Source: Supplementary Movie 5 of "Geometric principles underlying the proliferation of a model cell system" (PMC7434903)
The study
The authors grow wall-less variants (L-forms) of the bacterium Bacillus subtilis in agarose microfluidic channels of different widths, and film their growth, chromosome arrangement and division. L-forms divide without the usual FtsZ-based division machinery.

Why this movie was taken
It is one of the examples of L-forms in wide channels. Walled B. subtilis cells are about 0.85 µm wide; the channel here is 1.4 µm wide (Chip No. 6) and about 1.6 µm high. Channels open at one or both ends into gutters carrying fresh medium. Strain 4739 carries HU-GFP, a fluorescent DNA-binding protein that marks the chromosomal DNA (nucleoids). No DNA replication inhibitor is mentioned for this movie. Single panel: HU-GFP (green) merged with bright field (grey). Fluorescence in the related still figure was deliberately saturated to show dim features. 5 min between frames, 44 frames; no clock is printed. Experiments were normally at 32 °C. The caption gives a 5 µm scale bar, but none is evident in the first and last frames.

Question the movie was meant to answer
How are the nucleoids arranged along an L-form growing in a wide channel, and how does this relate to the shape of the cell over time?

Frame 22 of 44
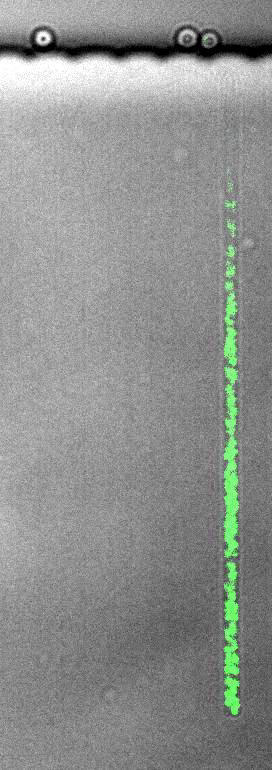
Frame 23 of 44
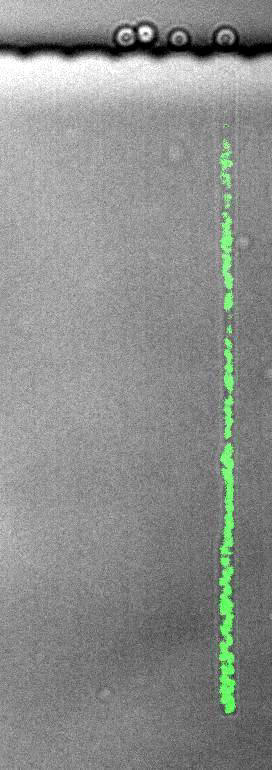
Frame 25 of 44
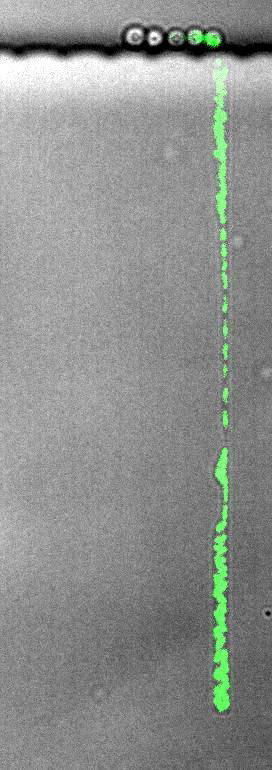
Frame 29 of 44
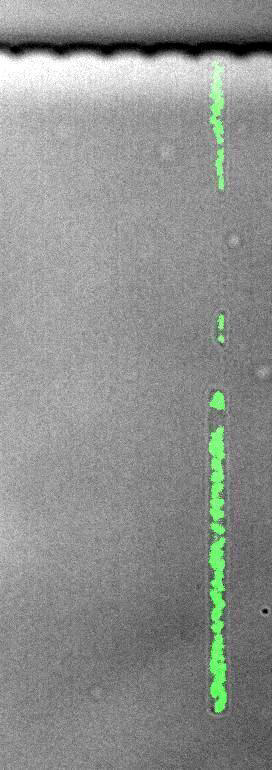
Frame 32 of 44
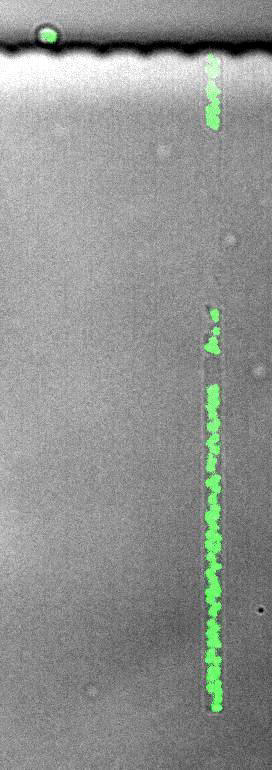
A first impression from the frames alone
The exported front may become a string of similar-sized spheres that keeps the cell's internal DNA order. Seen: soon after the tip reaches the mouth, round bodies of similar size appear, about two, then three, four and six in frames 21-24. In frames 25-26 about five lie in a row ending at the mouth. The far ones lack HU-GFP and the ones nearest the mouth are bright, matching the cell's own order of DNA-free cap first and chromosomes behind. My rough estimate is that one sphere holds about a channel-width of cell length, so growth per frame could supply a few. Inference: the thread pearls or breaks into near-uniform bodies once confinement ends, much as a confined liquid thread breaks at a channel step. This would make DNA-free vesicles first and DNA-bearing ones later, with channel width setting their size. It also gives the notes' uncertain bodies a likely origin. Membrane links and the budding itself are not resolved, and other channels could contribute.

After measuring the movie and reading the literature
Exiting wall-less cell becomes DNA-sorted bubble row
In one clean case in one movie, the tip of a wall-less bacterium reaching the end of its channel was followed by a row of similar-sized bubbles, first without visible DNA and then with DNA, as expected from where the DNA lay in the cell; the bubbling itself was already reported by the authors.

A wall-less B. subtilis cell grows along a 1.4 um channel with a DNA-poor tip ahead of its chromosomes. When the tip reaches the gutter, round bodies appear: none before, then 2, 3, 4, 6, 5 and 5 in frames 21-26. All 25 sightings lie at or left of the mouth. Where bodies can be tracked, all 6-7 new ones are on the mouth side, though one of five frame pairs could not be matched and another rests on my reading of coordinates. Ring diameter is 2.02 um with 8% spread, including repeated views; the inner edge varies more, about 14%. All 15 sightings in frames 21-24 have almost no green; in frame 25 green rises towards the mouth, 0, -0.5, 8, 54, 83, about one frame after solid DNA arrived. The first reader's observation is confirmed for this one export.

The interpretation is partly supported. The tests it most needs could not be run: no bud is resolved at 5 min, there is no membrane dye, and only one width can be measured. The available repeats are weak: a second wave in frames 37-44 roughly follows what arrives but clusters and mixes, and the only other movie with a usable exit, Movie 4 with narrower channels, shows irregular blebs and then a DNA-bearing bag entering the next channel. So the clean ordered row is 1 of 3 exits. Further evidence against a strict order: frame 26 is not monotonic, and one body brightens without moving. "DNA-free" means below a thresholded display.

Origin from this cell is very likely from timing, place and the DNA switch. Why the tip breaks up is untested. By my volume estimate each sphere uses about one channel-width of cell, shorter than tension-driven breakup would select and needing extra membrane, which favours the authors' excess-membrane model over a liquid thread. That channel width sets size is not shown.

The core event is in print. The source paper says L-forms leaving channels immediately form chains and clusters of spherical blebs and bubble out of channel ends; Fig. 1c shows it, and Fig. S3b shows rings, then green bodies, from this movie without comment. DNA-free pearling inside channels is Fig. 5; Listeria L-forms also pearl. What is left is the order and near-uniform size in one export, a small, expected extension.

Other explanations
1. Bodies carried in from other channels (8%). For: cropped field; no bud resolved; f21-22 cannot be matched. Against: 0 of 25 sightings right of the mouth in frames 21-26, none before tip arrival, colour switch follows this cell's DNA. In frames 39-44 a stuck green body sits about 1-11 px right of channel centre and green reaches x=239; this is beside the mouth and does not show arrival from elsewhere.
2. "DNA-free" is display threshold or focus (15% for the strong version). For: saturation, faint specks in the tip, x=175 brightening in place. Against: frame 25 neighbours range from 0 to 83; frame 42 rings at 0-2 sit in the same field as bodies at 60-83. A little DNA in the rings is not excluded.
3. Passive tension-driven breakup sized by the channel (15%). For: narrow ring-size spread. Against: segment too short by my estimate; Movie 4 gives irregular blebs and a bag.
4. Already divided cells leaving one by one (10% for the first row; likely in frames 31-37). For: the cell is divided inside the channel by frames 27-28. Against: side edges look continuous in frames 18-21, though the mouth zone is poorly resolved.
5. Size set by bleb mechanics, flow or gutter depth (50%, not exclusive of the main explanation). Not testable with one width.

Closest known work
PMC7434903 (opened; source, nearest): same strain and movie; reports bleb chains on exit and DNA-free pearling in channels. Left as new: only that DNA-free bodies precede DNA-bearing ones in the exit row (1 clean case) and their near-uniform size.
PMC5123018 (passages opened): Listeria L-forms pearl, vesicles linked by membrane tubes with cytoplasmic continuity; DNA in some strands only. No channel exit or order in the passages read.
PMC4244569 (abstract only): L-form blebbing and tubulation dependent on membrane synthesis.
PMC9961397 (abstract only): simulated growing vesicles, tubulation and budding; no DNA order.

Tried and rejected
Automatic ring detection also marked mouth ridges and gaps; only visually checked bodies were used. Rigid matching failed for f21-22, and its best shift for f24-25 differs in strength from my visual reading (3 of 6). Bead and in-channel widths were not compared by one edge because contrast reverses between channel and gutter. The cap could not be followed in the bright mouth zone. Body production stopped in frames 29-30 although a DNA-full front cell lay at the mouth, so emergence is not steady; wash-away is possible. Six literature searches found no ordered-export report; limited search.

